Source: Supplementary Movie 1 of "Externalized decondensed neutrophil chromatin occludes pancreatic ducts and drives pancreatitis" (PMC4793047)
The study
The authors ask what neutrophils do inside pancreatic ducts during inflammation of the pancreas. They use mouse models, patient samples, and cultured human blood neutrophils exposed to pancreatic juice or to single components of it.

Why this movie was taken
It is the live-cell test of whole pancreatic juice. Neutrophils from healthy donors are cultured at 37°C and 5% CO2 in a 1:1 mix of isotonic human pancreatic juice (from chronic pancreatitis) and isotonic HBSS medium. There is one panel: a grey transmitted-light image with colour overlaid. Green is most likely Sytox Green, a dye that does not enter intact cells and marks DNA that is extracellular or in permeabilized cells. Blue is probably the DNA dye Hoechst 33342, which the authors use in other movies; the caption does not name the colours. No clock or scale bar is visible in the frames supplied, and the frame interval is not given.

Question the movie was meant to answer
How do neutrophils and their DNA behave over time in pancreatic juice?

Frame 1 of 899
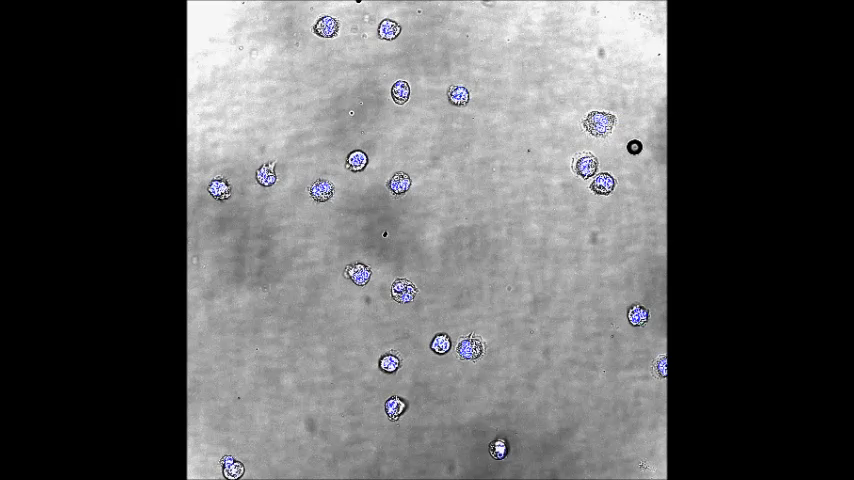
These are human blood neutrophils, short-lived phagocytes that normally crawl toward infection, engulf microbes and release granule proteases. They carry a segmented nucleus of compact chromatin inside a granule-packed cytoplasm. In other settings, strong stimuli make them undo that packing and expel chromatin as neutrophil extracellular traps (NETs), webs of DNA bearing histones and granule enzymes that can bind cells and particles together. Here they sit in half-strength pancreatic juice, a fluid they would meet after entering an inflamed duct; it is normally rich in bicarbonate and digestive enzymes or their precursors. The test is whether this mixture leaves them alive and motile, kills them, or makes them release DNA.

At the start, nearly all of the roughly twenty cells appear intact. Their DNA, probably labelled by Hoechst, is confined within the cell outline and in several cells resolves into separate lobes, so chromatin has not visibly decondensed. There is no clear Sytox Green signal, which argues that membranes still exclude the dye and that little DNA lies outside. Several cells have ruffled margins or pointed protrusions, suggesting an active cortex and some adhesion, while others are rounder. Most stand alone, with a few touching pairs, so there is no aggregation yet. One frame cannot show whether they are migrating.

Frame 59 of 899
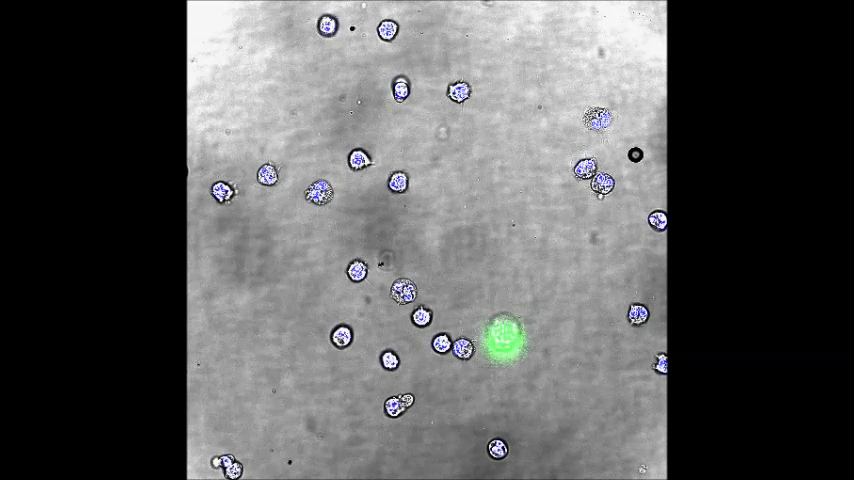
The settled neutrophils stay alive but crawl little: they hold their places while their cortex is remodelled. Several draw in ruffled margins and round up, including the touching pair and the cell beside the Sytox Green-positive body, which suggests that adhesion is weakening or contractility rising. Others grow spikes, and three push out clear, DNA-free bulges. In two of these cells a bulge is withdrawn and another forms elsewhere on the surface, as expected if actomyosin pressure forces cytoplasm out wherever membrane and cortex have loosened; osmotic stress could contribute. Their nuclei stay compact and Sytox Green-negative, so these bulges do not yet mean lysis.

The first Sytox Green-positive body is wider than its neighbours, with diffuse DNA signal. It first shows as a faint, defocused outline and then sharpens, so it sank in from suspension already permeabilized, as intact newcomers also did. It could be a NET-releasing or simply lysed cell; its release was not seen, and defocus still exaggerates its size.

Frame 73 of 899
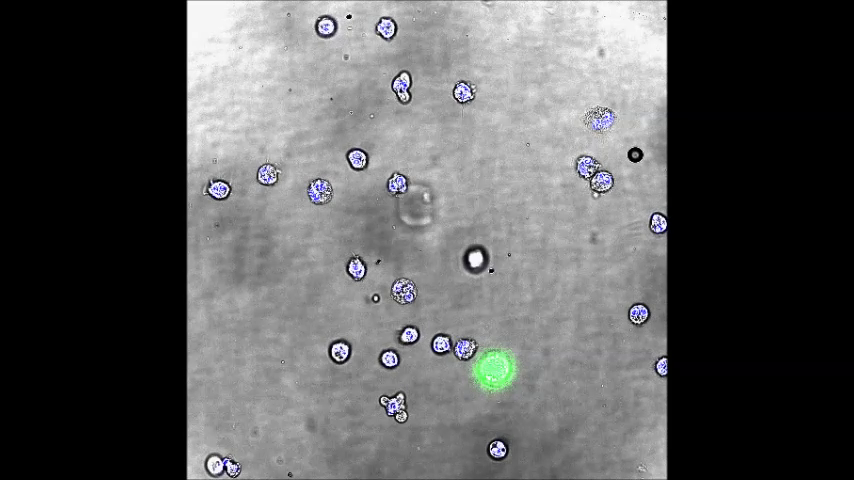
The neutrophils remain intact and are now blebbing actively. One cell withdraws its clear bulge, briefly becomes compact, then pushes out lobes at both ends; another goes from one bulge to several. The cell in the lower corner enlarges a DNA-free bulge until it is as wide as the cell body, with its nucleus near the neck between them. Retraction argues against simple osmotic swelling: in other cells, it follows regrowth of actin and myosin under the detached membrane. It probably means these cells still have ATP, though repeated blebbing can also precede death. Their nuclei stay compact and Sytox Green-negative.

Two rounded cells and the Sytox Green-positive body shift in roughly the same direction, slowing together, while neighbours stay put. This fits weakly attached cells carried by flow better than crawling. The Sytox Green-positive body stays round and shows no strands, so it now looks more like a permeabilized cell retaining its DNA than a spreading NET. A refractile, defocused sphere of about cell size is probably another neutrophil sinking in; smaller unlabelled particles drift through without visible capture.

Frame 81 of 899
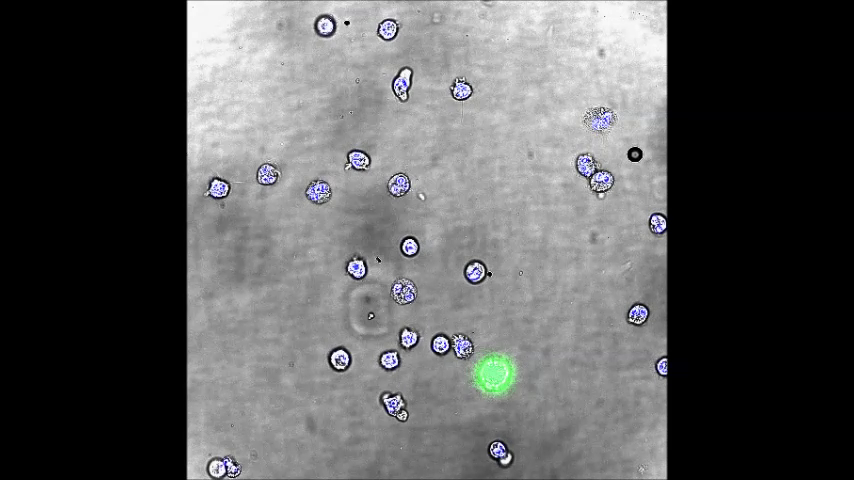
The neutrophils are still blebbing and settling, and some are beginning to attach and spread. The cell near the bottom edge starts a small DNA-free bleb and enlarges it, while the multi-bulged cell draws in its upper lobes and keeps the lower one. Cells are thus at different stages of the same cycle, consistent with local cortical failure and repair. Other cells extend short-lived ruffles and spikes, and one compact, ruffled cell broadens until its nuclear lobes separate clearly in view, which suggests flattening onto the substrate. None makes sustained headway.

The refractile sphere comes into focus as a neutrophil with an intact, Sytox Green-negative nucleus, and a second, smaller arrival does the same nearby. A dark particle stays at the first one's edge, possibly bound, but there is no sign of uptake.

The lone Sytox Green-positive body slips slightly without spreading or growing strands, so NET release has still not been seen.

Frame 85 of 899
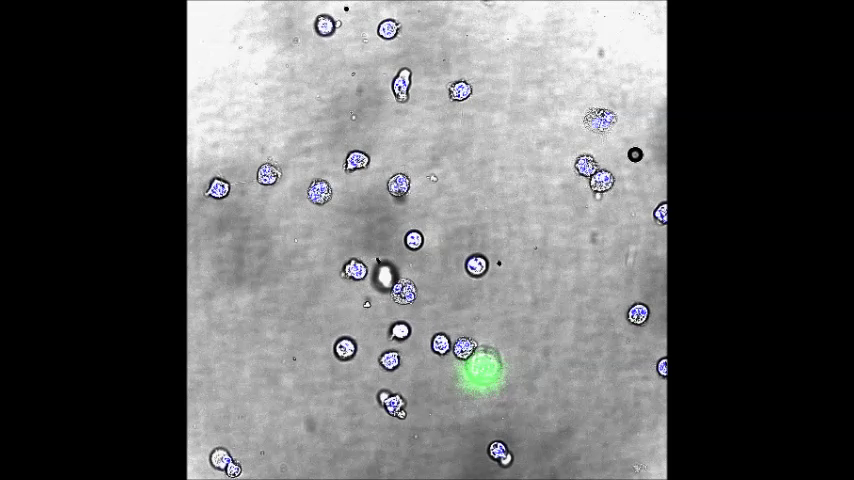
The fluid moves suddenly and carries the loose neutrophils, while anchored ones do not shift. Several smooth, round cells that had been drifting one way jump the other way between successive images, by up to about a third of a cell width; attached cells stay within a pixel. The illumination brightens at the same step, so this is probably a disturbance of the dish or focus, not crawling. One spiky cell rounds up, leaves its spot and keeps only a short tail, probably a retraction fibre or remaining tether. Its DNA signal disappears without Sytox Green entry, so it has probably lifted out of focus rather than lost its nucleus. A large defocused body, probably another sinking cell, arrives beside the flattened neutrophil.

Blebbing continues: the multi-bulged cell swells an upper lobe again while its lower one shrinks, and a round cell near the top gains a small bleb.

The Sytox Green-positive body drifts until it touches or overlaps the ruffled neutrophil, whose spikes shorten. Its lopsided halo shows no strands and may be defocus; neither NET release nor engulfment is evident. The dark particle separates from the recent arrival, so my suggestion of binding now looks unlikely.

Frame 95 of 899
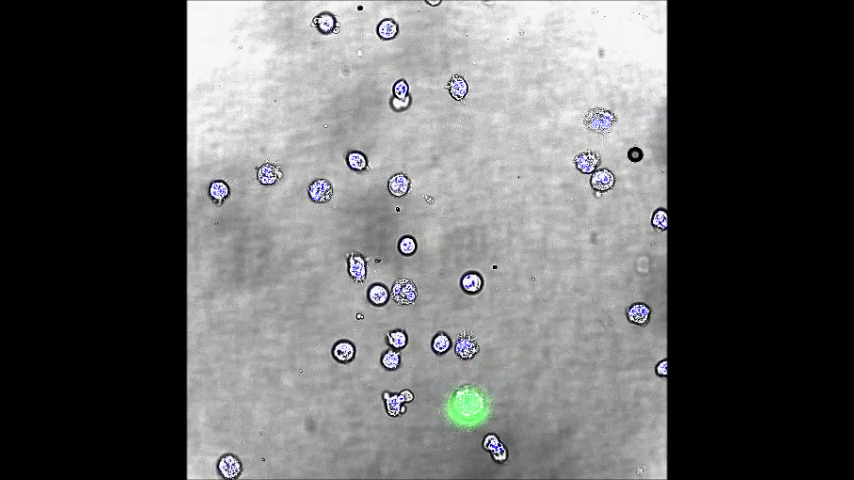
The neutrophils now differ in how their blebs end: some are still exchanged for new ones, but one cell loses its shape altogether. Near the lower corner, the wide DNA-free bulge and the cell body merge into a single round cell of about the same total area, and DNA that had sat beside the neck now shows, paler, through most of it. A bleb under repair would shrink back and leave the nucleus compact, so the cortex has more likely given way; the cell remains Sytox Green-negative. The cell near the bottom edge, by contrast, withdraws one bulge and extends another on the opposite side, and nuclear DNA now reaches into it, probably squeezed there by contraction. Elsewhere, the elongated cell loses its upper lobe while its lower one swells.

The tethered cell regains its DNA signal, supporting temporary defocus, and comes to rest almost touching the cell below. The body beside the flattened neutrophil resolves into an intact, round neutrophil.

The Sytox Green-positive body drifts away from the ruffled neutrophil, so their contact was not firm adhesion or engulfment. That neutrophil then grows spikes mainly on its far side, giving no sign of pursuit. The body still shows no strands, and no new cell becomes permeable.

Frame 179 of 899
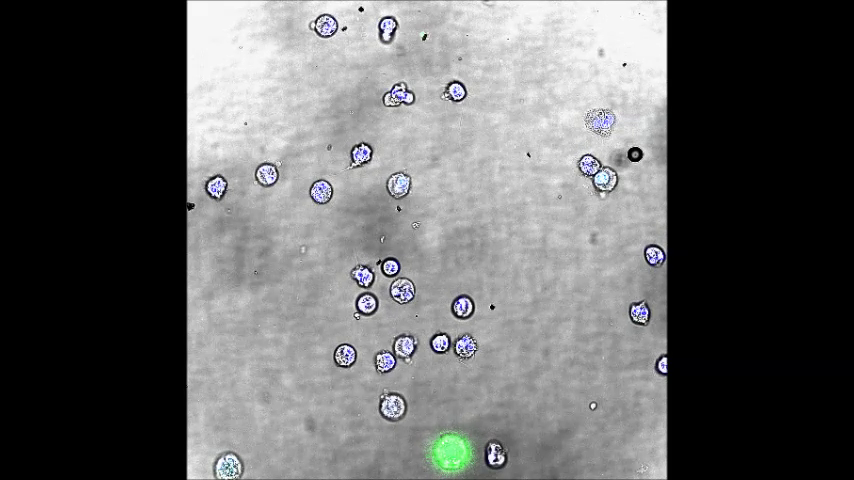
The first neutrophils are now losing their membrane barrier in place, so juice exposure is moving from surface disturbance toward death. Weak Sytox Green signal builds over the DNA of the corner cell and the lower member of the right-hand pair, then faintly in a central cell. All three are round, and the signal stays within their outlines: dye is leaking in, but no NET has been expelled.

The multi-bulged cell near the bottom abruptly loses its blebs and rounds up, and its nuclear DNA signal falls to about half as the DNA becomes more diffuse; only tens of frames later does it begin to admit Sytox Green. The corner cell likewise had diffuse DNA before dye entry. In these two cells, cortical failure and probably some chromatin loosening thus come before the leak; early NET formation and simple lysis both fit. In the right-hand pair's lower member, however, the nuclear lobes have drawn into one compact ball as dye enters.

Others still bleb, notably the elongated cell, while a cell at the top edge blebs vigorously and then rounds up and broadens, still Sytox Green-negative, so timing differs between cells. The bright Sytox Green-positive body drifts, then nearly stops, still strandless.

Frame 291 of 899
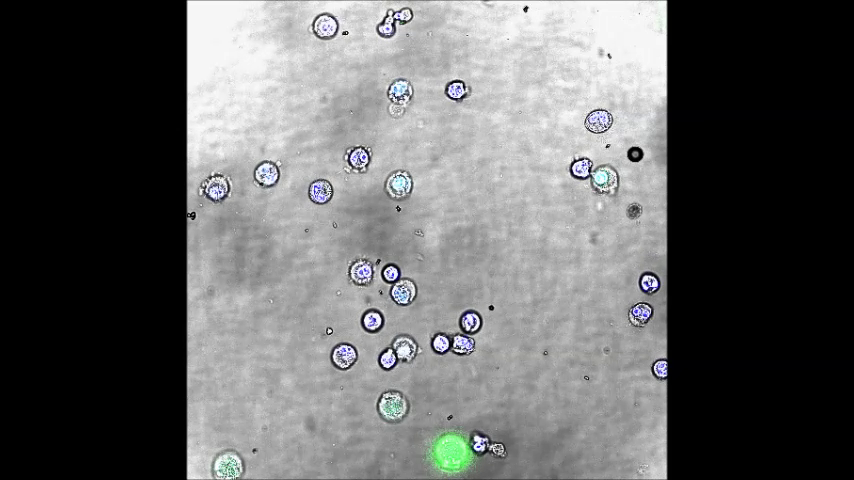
Membrane failure is now spreading cell by cell. The elongated, blebbing neutrophil in the upper part of the field shows the order: it pushes out a large, DNA-free bleb, rounds up, then its nucleus gains Sytox Green while the bleb fades to a pale ghost. The formerly multi-bulged cell near the bottom also becomes Sytox Green-positive, so its earlier abrupt rounding did precede loss of the barrier. Signal strengthens in the three earlier leaky cells and appears faintly in a few others.

Their chromatin differs: it fills much of the corner and bottom cells, suggesting decondensation, but stays a compact ball in the central cell and the right-hand pair's lower member. All remains within cell outlines, so no NET has been expelled; juice proteases could be weakening membrane and cortex, though this movie cannot identify the agent.

Several spiky neutrophils now round up with a fringe of small blebs, while others stay compact and Sytox Green-negative. One blebbing cell shifts against the bright body, trailing a lobe, without engulfing it; crawling and drift both remain possible.

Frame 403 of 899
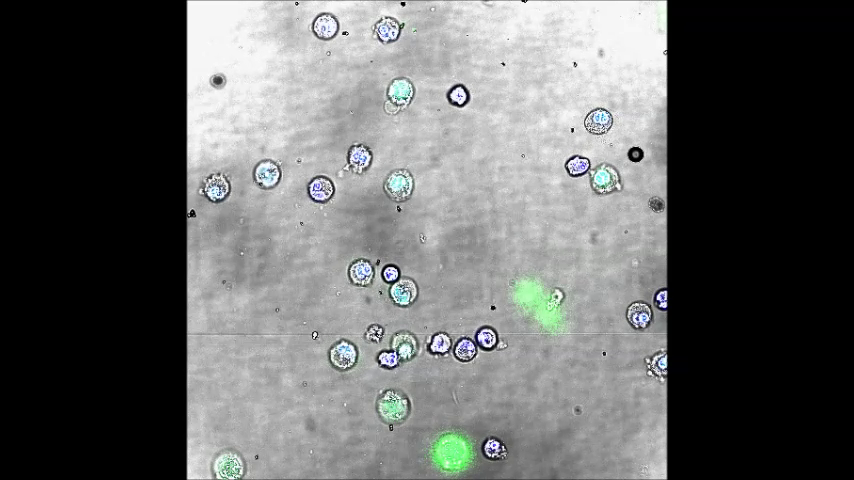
A neutrophil now releases its DNA by bursting, while slower membrane leakage continues elsewhere. A smooth, Sytox Green-negative neutrophil in the lower central group ruptures from one image to the next: it roughens, a spray of fine particles, probably granules, appears around it, and its nuclear signal vanishes within two or three further images, leaving a small granular remnant. It shows no earlier dye entry and no visible nuclear swelling. A faint Sytox Green haze then spreads one to two cell widths beyond the remnant and is nearly gone from it by the end of the interval. Its chromatin was therefore probably expelled and dispersed, perhaps thinned by nucleases in the juice. The cells that have leaked slowly so far still hold their DNA.

A separate, diffuse Sytox Green-positive cloud arrives from above the focal plane with a DNA-free, refractile fragment, then elongates past it. The cloud is extracellular DNA, most likely a NET or lysed-cell chromatin; its release was not seen, and flow or focus may explain the stretching.

Sytox Green strengthens in the earlier leaky cells and begins to show in several peripheral ones. Others still remodel: the lobed cell at the top edge rounds up, and the neutrophil beside the bright body retracts its trailing lobe.

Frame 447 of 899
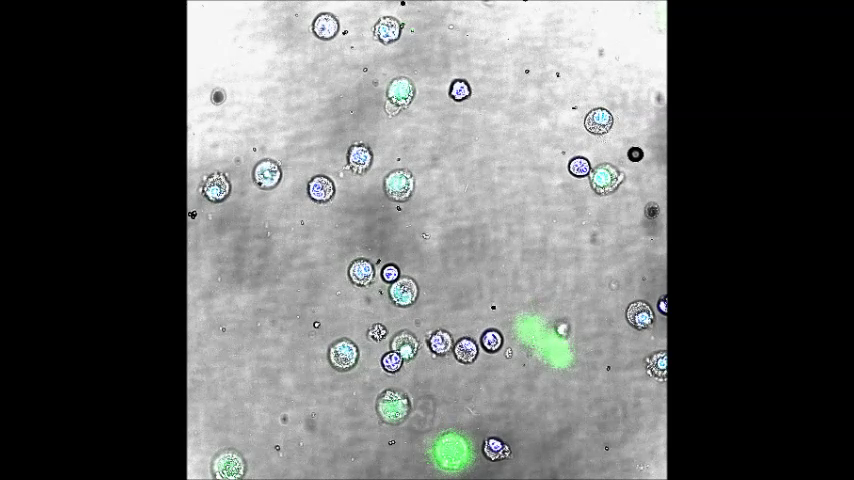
The extracellular DNA cloud holds together as it moves, as expected if its chromatin is physically linked, whether in a NET or as DNA spilled by lysis. It keeps its elongated form while drifting past its neighbours, and the refractile fragment travels with it almost in step. This makes tethering likely and weakens my description of DNA extending past a separate fragment. Its Sytox Green signal becomes denser and more even, perhaps as more of it enters focus or binds dye, but no cell is seen feeding it.

Leakage advances slowly, with Sytox Green strengthening modestly in several nuclei still held within cell outlines. Other neutrophils keep remodelling: the spiky cell touching a leaky neighbour rounds up quickly late on, revealing separate nuclear lobes, while the one beside the bright body extends a granular lobe. A small DNA-free fragment, which drifted in and came to lie against the smooth cell at the end of the lower chain, moves off again, so it shows neither shedding nor lasting capture. The remnant left by the burst stays unlabelled, so its DNA loss was probably not temporary defocus.

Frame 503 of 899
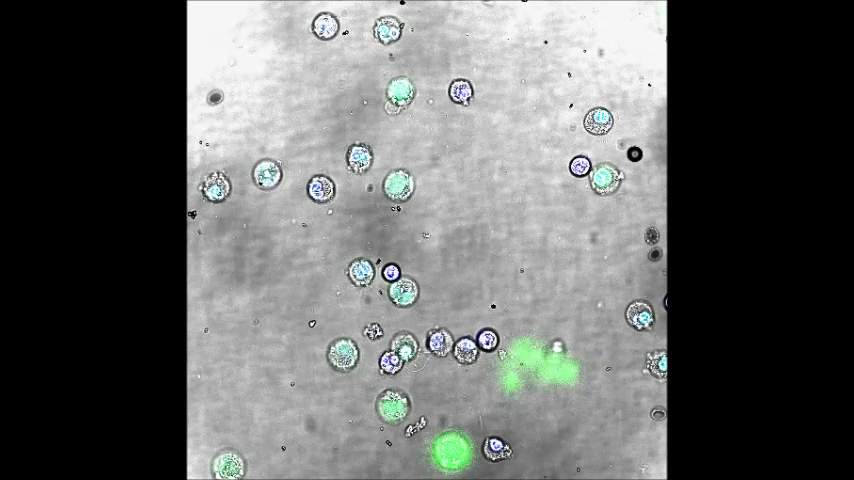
The extracellular DNA is opening out while still moving as one piece. The cloud grows a third Sytox Green-positive lobe on its side nearest the neutrophil chain: first a faint haze, then a denser patch still joined to the rest, with the DNA-free fragment staying at its edge. Linked chromatin is probably unfolding, or a further part is sinking into focus. No cell feeds it, and no neighbour is caught or visibly reacts, so NET and lysed-cell chromatin remain equally possible.

Leakage continues to develop slowly in the attached cells: in the one left of the burst remnant, Sytox Green now covers most of the nuclear area, as if its chromatin is loosening within the cell outline, and the central leaky cell's compact ball widens too. Intact neutrophils still change shape. The angular cell near the top rounds up and extends a small bleb, and the one touching a leaky neighbour becomes rougher.

A long, thin thread, about two cell widths, appears below the leaky neighbour, swings in the fluid and ends as a loop hanging between it and the first cell of the chain. It carries no detectable Sytox Green, so it is more likely a membrane tether or tube than a NET strand; its origin was not seen. A DNA-free granular fragment settles nearby, probably cell debris.

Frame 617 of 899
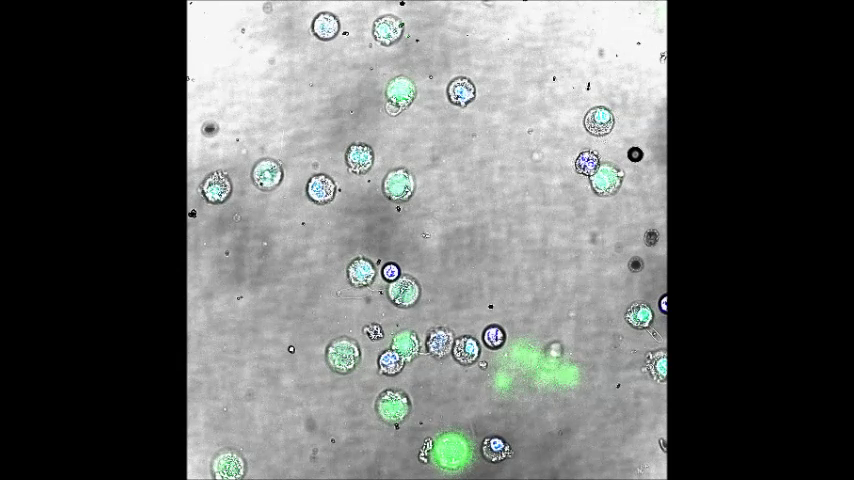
Leaky neutrophils are now loosening their chromatin inside the cell outline. In the lower group, the cell touching the lobed neutrophil holds its DNA as a compact ball at first; the ball then swells to fill most of the cell as Sytox Green rises, and in the last images the DNA bulges at one side where the outline is lost, so release may be starting. The lower member of the right-hand pair also loses its compact ball, without release. Both admitted dye well before this, so here a slow leak precedes decondensation. In stimulated NET formation elsewhere, chromatin expands until it reaches the membrane, which then ruptures (PMC6138659); a leak is not yet such a rupture, so that last step could still follow the same rule. Proteases or ions entering through the leaks may be loosening the chromatin.

The pair's upper member, long smooth and compact, abruptly puts out lobes, then becomes broad and granular, still Sytox Green-negative. A cell near the right edge extends a thin, DNA-free tube as its nucleus broadens, probably detached membrane. The unlabelled thread between the leaky cell and the chain persists and straightens. Faint dye entry spreads to more cells, but a few smooth ones still exclude it.

The extracellular DNA barely moves or spreads. A granular fragment reaches the bright body and stays against it, possibly stuck.

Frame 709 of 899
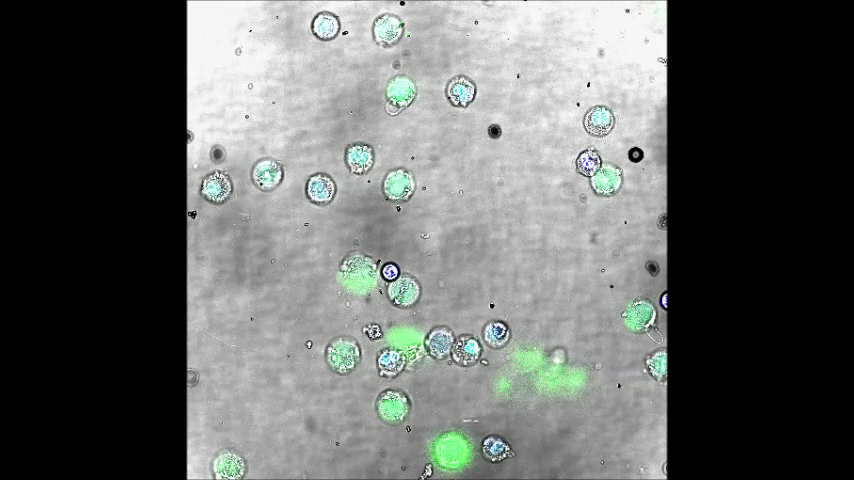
Leaky neutrophils are now expelling their chromatin, the clearest local DNA release in view so far. In the lower group, the cell whose compact ball had just swollen releases DNA first: its Sytox Green-positive mass spreads out to one side and roughly doubles in area, leaving a granular, DNA-poor body against the lobed neighbour. Later, the leaky cell beside the small smooth neutrophil lets DNA out through its lower side, and the cloud grows until it is wider than the original cell. Near the right edge, chromatin fills the tube-bearing cell, then spills past its outline late on.

Chromatin swelling probably pushes through a local membrane tear, as measured swelling pressures suggest in other NET-forming neutrophils (PMC6138659). The clouds stay cohesive beside their cells, as linked, NET-like chromatin would, but lytic spillage remains possible. Slow leakage can therefore lead on to release.

The smooth neutrophil ending the lower chain abruptly turns broad and granular, begins to admit Sytox Green within a few images and is clearly leaky by the end. It had excluded dye until then, so collapse of its surface and loss of the barrier come close together. Farther along the chain, another cell's nucleus loses its lobes and becomes diffuse. The granular fragment leaves the bright body, so it was not firmly stuck.

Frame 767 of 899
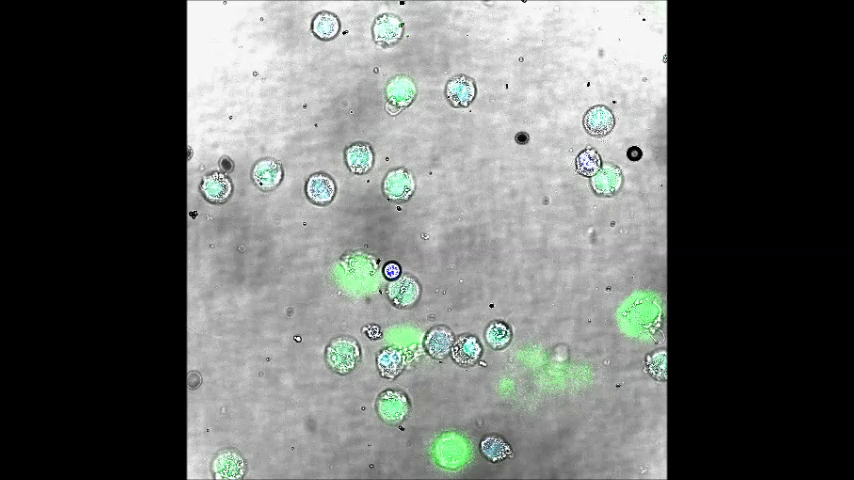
Released chromatin is now unfolding into clouds well beyond the cells it came from. The tube-bearing neutrophil near the right edge shows this best: DNA emerges on the side away from its tube, expands quickly at first, then more slowly until it surrounds much of the cell. Broken membrane outlines and the tube persist within or beside the DNA, so chromatin probably swells out through a tear rather than the whole cell dissolving. DNA from the cell beside the small smooth neutrophil likewise spreads around its side. Both clouds stay rounded and attached, NET-like, though no strands resolve and neighbours are not caught.

Earlier stages continue elsewhere. The cell above the right-hand pair loses its compact nuclear lobes as DNA fills more of its interior; the one beside the bright body does the same as it rounds up. Sytox Green rises clearly in the cell ending the lower chain. The small smooth neutrophil still excludes it.

The older drifting cloud becomes paler and patchier, perhaps through dispersal, nuclease digestion or defocus.

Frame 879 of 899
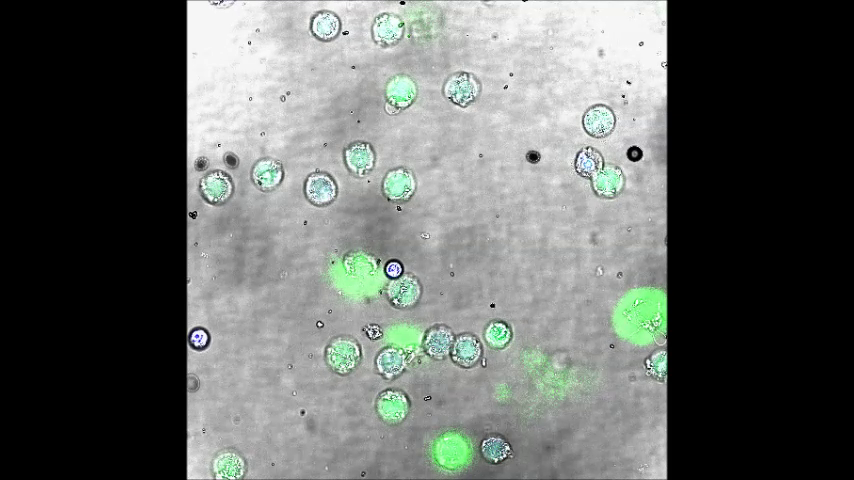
Neutrophil death is converging on one late state: a leaky membrane with chromatin loosened throughout the cell. In the lower chain, the cell next to the end one loses its compact nuclear mass early, and the lobed neutrophil below the first local cloud follows later; both finish rounder, with diffuse DNA. The cell above the centre broadens similarly, and the chain's end cell gains more Sytox Green. The pair's upper member, long the last of the first-seen cells to exclude dye, now admits Sytox Green over its nucleus at a steadily rising level, so it too has lost its barrier. Chromatin swelling thus seems common, but none of these cells expels DNA.

The existing releases keep unfolding slowly. The cloud near the right edge now envelops its broken cell, while the one beside the small smooth neutrophil spreads away from a paler cell body. Both stay cohesive, NET-like, without visible strands or trapped neighbours. The older drifting cloud thins further while the resting bright body keeps its size, which argues against bleaching. Another diffuse DNA cloud drifts in at the top edge.

Two smooth neutrophils, one newly arrived at the left, still exclude Sytox Green, so susceptibility or exposure probably differs.

